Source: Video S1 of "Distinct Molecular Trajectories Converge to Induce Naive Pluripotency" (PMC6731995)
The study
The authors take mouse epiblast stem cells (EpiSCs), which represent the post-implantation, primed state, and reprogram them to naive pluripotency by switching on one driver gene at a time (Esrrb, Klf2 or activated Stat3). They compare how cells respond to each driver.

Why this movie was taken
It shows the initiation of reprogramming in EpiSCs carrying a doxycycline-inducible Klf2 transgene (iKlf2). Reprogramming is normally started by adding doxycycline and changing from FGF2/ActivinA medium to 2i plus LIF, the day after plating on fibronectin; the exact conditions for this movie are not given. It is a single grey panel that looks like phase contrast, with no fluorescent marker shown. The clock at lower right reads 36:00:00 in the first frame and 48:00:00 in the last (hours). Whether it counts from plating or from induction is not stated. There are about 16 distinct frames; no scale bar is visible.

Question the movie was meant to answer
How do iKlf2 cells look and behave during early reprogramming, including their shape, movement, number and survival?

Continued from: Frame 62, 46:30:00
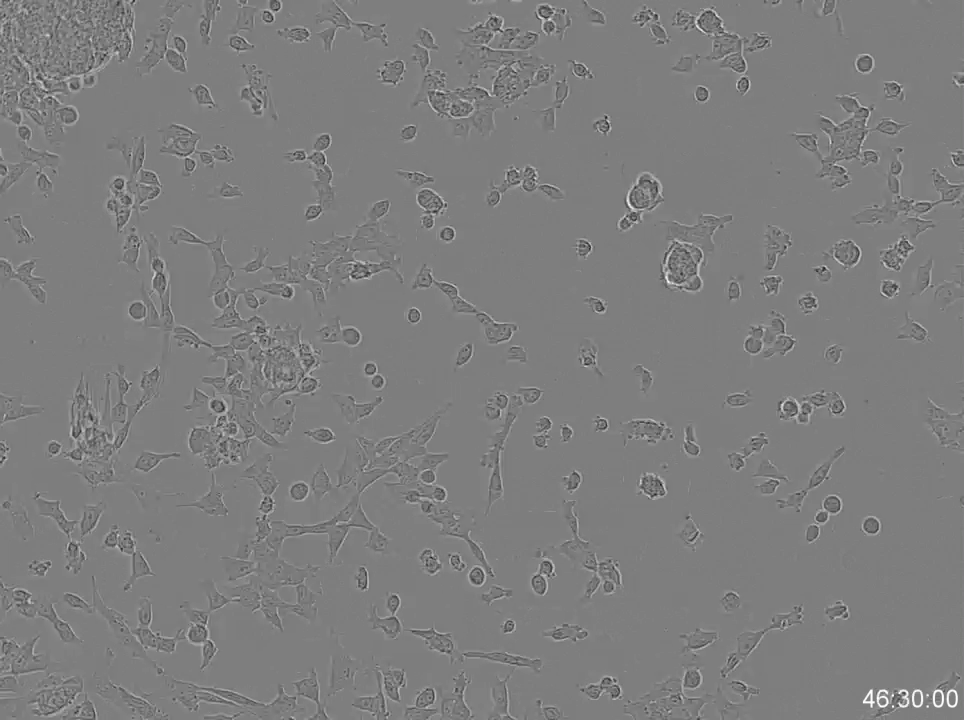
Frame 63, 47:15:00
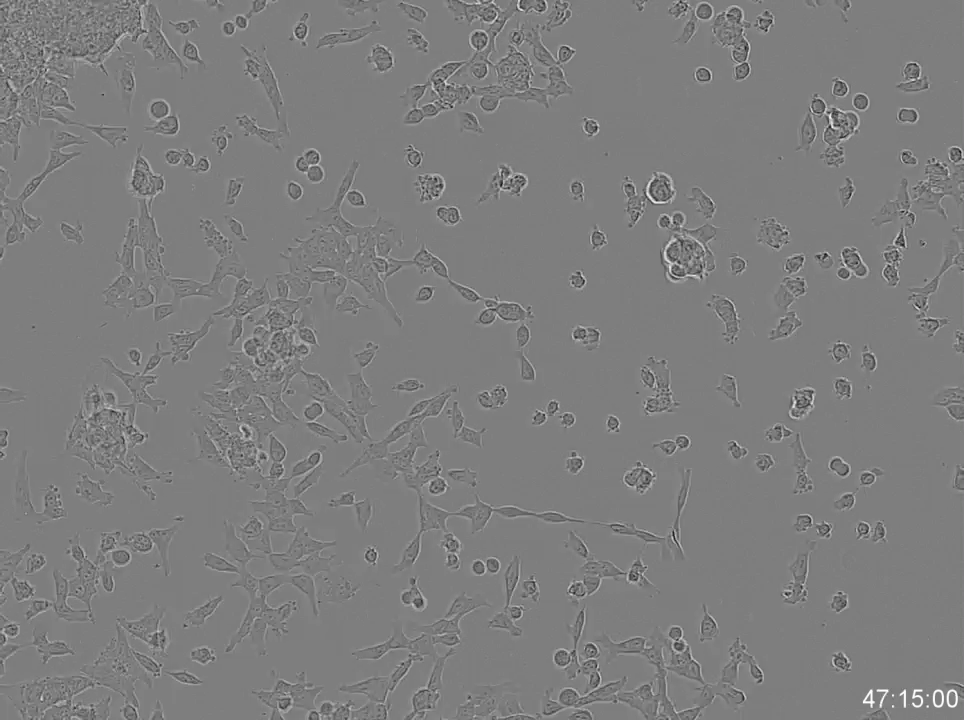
The cells are linking into a wider network while the central mound tightens again. Rounded, bulging cells have replaced its flat, ragged surface, consistent with renewed cortical tension. The clump below it does the opposite, flattening into angular cells around a dense core, while the sheet above broadens and sends out long, tapering processes. Neighbouring groups thus still alternate between contraction and integrin-based spreading.

Farther right, a long, thin chain of end-to-end cells now spans a formerly open gap, probably kept taut by traction at its ends. Where the former column stood, flat cells spread beneath a compact clump and join cells leading toward the mound. The spiked cells nearby have become a rounder, denser group with few spikes, so those protrusions were short-lived.

The fringe on the large colony's lower flank spreads further into flat, spindle-shaped cells and short chains, while both domes farther right stay compact and smooth-edged. Division is directly visible again: one smooth cell is a waisted capsule and another is pinched into two lobes, as in late mitosis and cytokinesis. A bright body in the flattened clump may be a dying cell, but widespread debris is absent.

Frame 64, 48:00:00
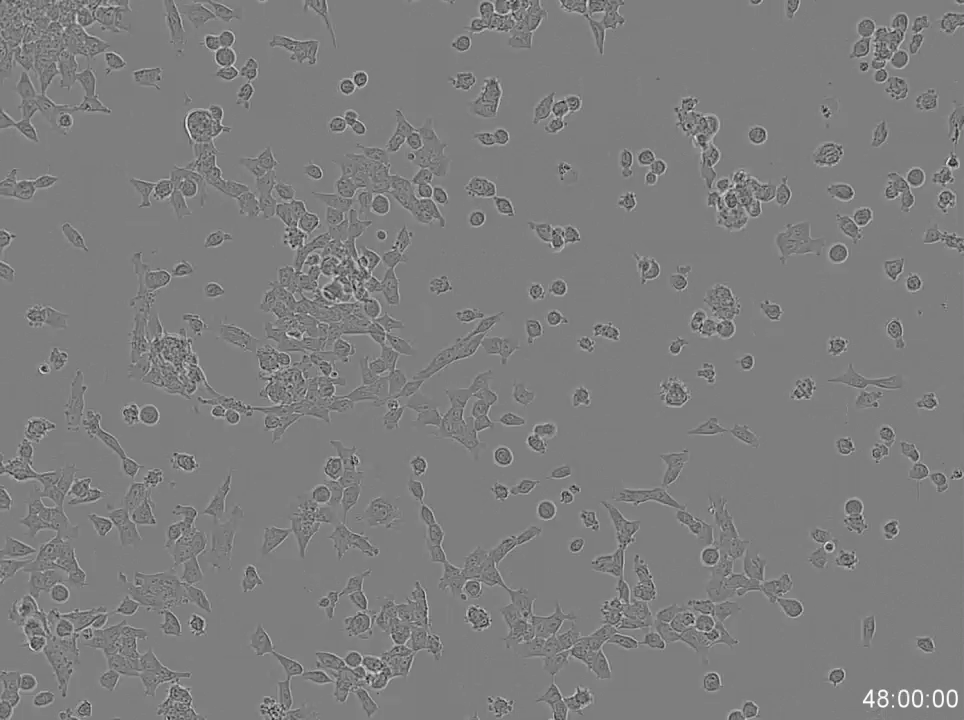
The cells are loosening some contacts while building others. The dome farther right loses its smooth, taut border and becomes a lobed cluster of distinct, partly blebbed cells, joined by a short chain to a ragged group above, about where the smaller dome stood. Falling cortical tension would explain this. Meanwhile the compact clump that topped the former column rounds up into a new smooth-edged dome seated on flat cells, so domes form and dissolve within one interval rather than accumulating.

The long chain across the gap has broken into separate spindle-shaped cells and pairs, probably because weak end-to-end contacts failed under traction. The dense group on the mound's left puts out a thin, taut strand that reaches the mound's base, where the mound and the clump below now form one mass.

The whole field moves by about four cell widths in this interval, which carries most of the large colony out of view, so its absence is not dispersal. Earlier intervals shifted by about one cell width or less, so the rearrangements described before are real.

Smooth spheres and touching pairs remain consistent with division. Two pale, granular bodies and a few small, bright spheres may be dead cells, but at 48 h the population persists without widespread death or a stable naive-like morphology.

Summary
Primed epiblast cells usually hold together as flat epithelia through cadherin junctions and integrin grip. Here, with inducible Klf2, they form a mixed population that keeps shifting between spreading, contracting and linking up. At 36:00 most cells are single or in small groups, alongside spindles, thin sheets and one dense colony. The central mound compacts by 37:30, spreads by 40:30, rounds up at 42:00 and 43:30 and alternates until 48:00, probably as actomyosin tension and integrin adhesion trade off. Neighbouring clusters change out of step; a few round into smooth domes (42:00, 46:30, 48:00), and those followed dissolve within hours. Cells also form files and strands that break within hours (42:45–48:00), and by 48:00 branched groups occupy much more of the field. Waisted, dividing cells appear at 36:00, 40:30 and 47:15, and smooth spheres and touching pairs recur throughout. Blebbed cells are common, but debris stays sparse. Because frames are 45 minutes apart, most individual cells cannot be followed.

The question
The movie answers this partly. Shape is clear: cells remain heterogeneous, and clusters compact and spread reversibly (36:00, 40:30, 43:30, 45:45, 48:00). Movement is strong: most single cells cannot be matched after 45 minutes, although the field itself shifts by only about one cell width or less per frame until the last interval, when it moves by about four; the frame spacing prevents reliable speeds. Cell number rises: outside the large colony an automated count goes from about 190 bodies to 280 between 36:00 and 47:15, and covered area from about 23% to 38%, in both halves of the field. The count misses cells in clusters, and cells entering the view may contribute, but visible divisions support proliferation. Survival looks good for the population, with only a few probable dead cells, mostly at 47:15–48:00; detached dead cells could be missed. In the study's activated-Stat3 movie, by contrast, rounded debris gathers around a large flat sheet from 39:00 on its clock, though that is one field. Without a Klf2 or naive reporter, or an uninduced control, this movie cannot show reprogramming or attribute any behaviour to Klf2. In earlier work only about 0.1–1% of epiblast stem cells given Klf2, Klf4 or Nanog converted (PMC3459098), so few of these cells may be on that path.

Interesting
1. Clusters compact and relax asynchronously (mound at 40:30, 43:30 and 45:45; domes at 46:30 and 48:00). Local tension, rather than a shared fate step, may set their shape. In the study's longer iKlf2 reporter movie, a group also goes from spread (44:30) to domed (52:45) and some domes there persist. An early reporter, probably Brachyury, is already on in such groups, while a second, probably Rex1, becomes clear only near 130 h. So doming may precede the naive state by days. I am fairly sure of the reversals, not of the cause. Test with E-cadherin and myosin reporters, mild ROCK inhibition and a naive reporter.

2. Many isolated cells stay round or blebbed, while connected cells are more often flat and angular (48:00). Contact may promote spreading, or weakly adherent cells may fail to join groups. Blebbing may also be survivable. I am moderately sure of the pattern. Test by varying plating density and fibronectin, and by tracking cells with a caspase reporter.

3. Files of end-to-end cells form and break (42:45, 45:00, 47:15). They could be cells guiding one another, or a subset drifting toward a mesoderm-like, mesenchymal state. I am confident they are transient, unsure what they mean. Similar chains appear in the activated-Stat3 movie (31:00), so they may not depend on Klf2. Test with faster imaging, E-cadherin, vimentin and Brachyury staining, and comparison with uninduced, Esrrb and Stat3 cells.

